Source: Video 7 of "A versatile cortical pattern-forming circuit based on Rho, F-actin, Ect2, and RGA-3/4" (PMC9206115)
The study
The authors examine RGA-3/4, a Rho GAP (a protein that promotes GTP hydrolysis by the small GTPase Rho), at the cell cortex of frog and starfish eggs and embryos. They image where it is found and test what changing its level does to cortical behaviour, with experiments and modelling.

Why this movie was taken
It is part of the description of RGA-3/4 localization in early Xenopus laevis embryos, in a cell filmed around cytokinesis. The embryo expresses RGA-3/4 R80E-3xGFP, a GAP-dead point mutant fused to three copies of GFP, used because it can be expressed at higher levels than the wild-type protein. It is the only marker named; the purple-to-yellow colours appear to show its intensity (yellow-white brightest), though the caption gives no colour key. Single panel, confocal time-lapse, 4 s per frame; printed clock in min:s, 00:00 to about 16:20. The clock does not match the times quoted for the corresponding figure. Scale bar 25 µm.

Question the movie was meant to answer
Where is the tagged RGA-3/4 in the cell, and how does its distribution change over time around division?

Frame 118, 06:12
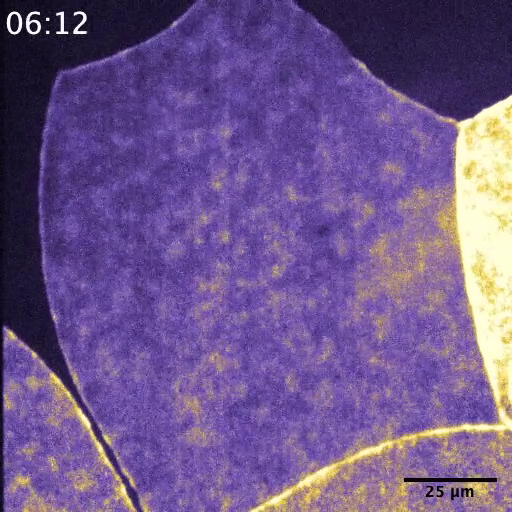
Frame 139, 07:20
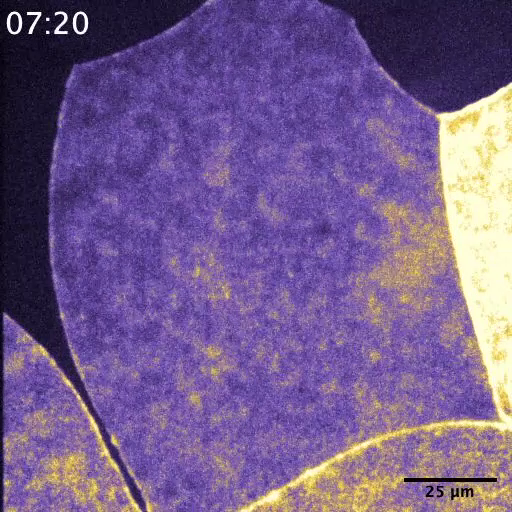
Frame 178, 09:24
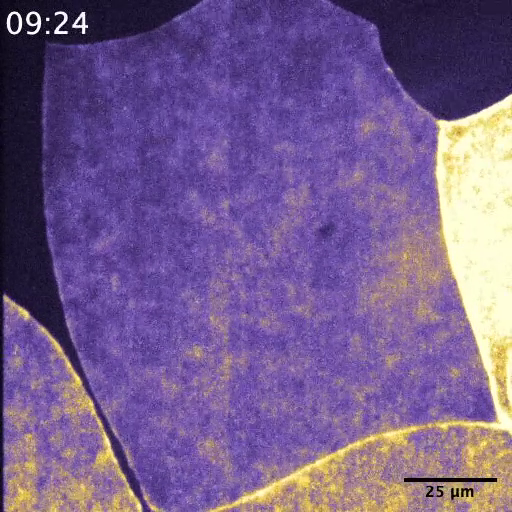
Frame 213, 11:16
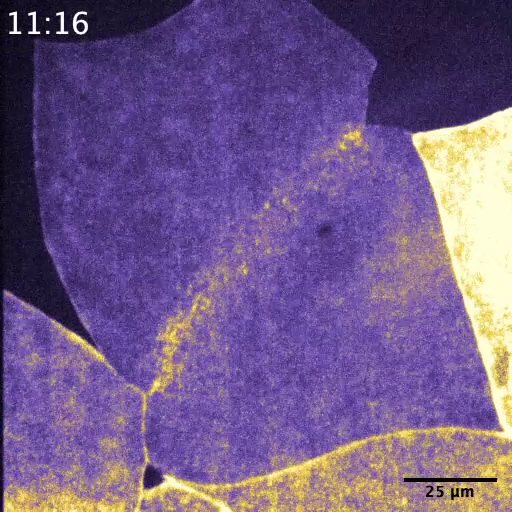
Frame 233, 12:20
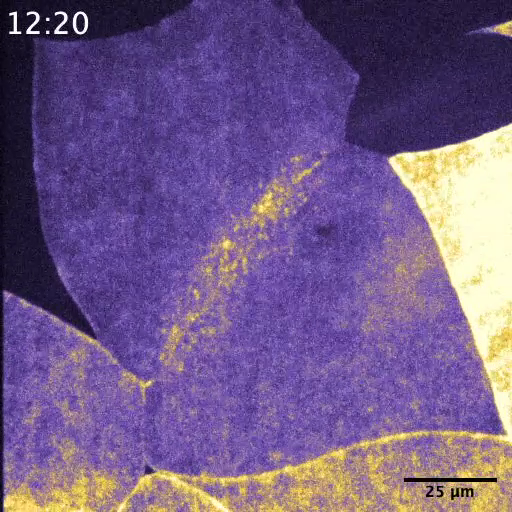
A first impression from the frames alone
An unlabelled cell may be dividing, seen only through labelled neighbours drawn into its furrow. Seen: the central cell's shoulder becomes angular from about 06:04 and points ever further into the dark region. From about 12:08 a thin labelled wedge enters the same region from the far side. The two approach, meet at about 14:56 and form a continuous line by 15:52 to 16:20, dividing the dark region into two compartments. The notes treated this as a neighbour's edge making a contact. Inference: it could be the complete outline of an unlabelled blastomere's cleavage, with labelled cells following both furrow ends, just as the lower-left neighbour follows the central cell's furrow. It would also explain the shoulder's outward movement as pull from outside. Two dark cells already separate, with labelled cytoplasm or membrane filling the gap, is the main alternative.

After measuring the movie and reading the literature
Invisible cell's division seen through its glowing neighbours
In one frog embryo movie, a dark patch is split into two rounded halves as labelled cells on either side are drawn toward each other, which is best explained by the division of a cell that carries too little label to be seen, although the division itself is not visible.

The test that would settle this, a membrane or DNA marker in the dark cell, cannot be run on a one-channel movie. What follows is one event, in which the division itself is inferred.

Cells in an early frog embryo stay attached, so a furrow can draw neighbours' edges inward. Here the central cell's border with a dark region is smooth in 16 of 16 samples up to 5.9 min (0-7 degrees), then kinks to 51 degrees by 6.7 min, inside the field; a control border stays at 7-15 degrees. A bright wedge enters from the opposite side at 11.6 min, and the tips close from 29.5 um at 12.6 min to 14.2 um at 15.0 min. A thin line then appears between them, and the lower half ends as a convex oval. The first reader's continuous line is wrong: a dark break of about 2 um persists in 8 of 8 late frames sampled.

The best reading is cleavage of an unlabelled or weakly labelled blastomere, about 75%. The main support is a positive control: in Video 6, where F-actin shows one dividing cell, neighbours make similar kinks and wedges at 2 of 2 furrow ends. A labelled wedge between daughters is also seen in Fig. 3C at 11:12. Injection at the two- or four-cell stage makes uneven label expected.

Several results count against it. In Fig. 3C at 04:52 both furrow ends show gaps, not closely following neighbours. The shoulder moves about 8 um in about 1.2 min with loss of edge label, which could be a local bulge or release. The event takes about 9 min and starts before the central cell's furrow. A glow step lies along the future line by 11.2 min, as two existing cells might give. The final line appears along about 10 um at nearly one time, so focus may contribute. Two existing dark cells remain the main rival (17%), because their border would be invisible. Medium is unlikely: the region is brighter than the left gap at each matched distance, although scatter contributes. 'Pull' was not measured.

The paper shows the outcome in Fig. 3B at 42:56 without comment and discusses Video 7 only for waves. Junction deformation and new contacts with neighbours during Xenopus cytokinesis are already stated in PMC5361196. What remains is a caution for this movie: part of the central cell's shape change probably has a cause outside it.

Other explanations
(1) Two unlabelled cells already present, labelled neighbours moving or protruding between them: about 17%. For: a dark-dark border is invisible here; early glow step; fast bulge. Against: no vertex on the shared border in 16 of 16 samples before 6 min; both compartments take rounded outlines.
(2) Medium or a gap: about 4%. Against: brighter than the left gap at every matched distance, and the halves bulge outward. For: display units are not linear, and the very bright neighbour scatters light into it.
(3) Focus change bringing deeper neighbour parts into the plane: about 4% as the whole cause. For: near-simultaneous final line. Against: it does not predict the kink at 6 min and the coaxial approach. It may contribute.
The faint band in the lower half stays nearly fixed in the image and is probably out-of-focus glow, so it is not counted as a furrow. The break of about 2 um could be a bridge or just a contact between two processes.

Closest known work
PMC5361196 (opened, passages; Xenopus embryo epithelium): nearest. It states that ring constriction deforms cell-cell junctions and leads to new junctions between daughters and with neighbours. Same process, divider visible, cadherin tension measured. Left as new: only that one unlabelled cell's division may be read from its labelled neighbours.
PMC9206115 (opened; source): Fig. 3A, 3C and Video 6 show the geometry around a visible divider.
PMC5357043 (opened, passages): general review of lateral membranes; background only.
PMC6562445 (abstract only): Dictyostelium 'midwife' neighbours cross the furrow; different system.
Herszterg 2013 and Guillot & Lecuit 2013 are cited in PMC5361196 and were not opened.

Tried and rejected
A quadratic-residual kink test was dominated by a second corner, and the wider turning-angle window by the same corner at 3.9-5.9 min; replaced by the x<395 window with a control border. Convexity defects were too noisy. The search for a pre-existing dark-dark border gave a glow step that cannot decide. Closure speed was not compared with Video 6, because 11 s/frame and the Fig. 3A times did not appear to agree when frames were matched by eye. Thin spikes in Video 5 could not be tied to a division. Withdrawn from the first version: that Fig. 3C daughters are unlabelled (they are dim and were labelled earlier), and that several neighbours cleave at once (only the central cell is seen to).

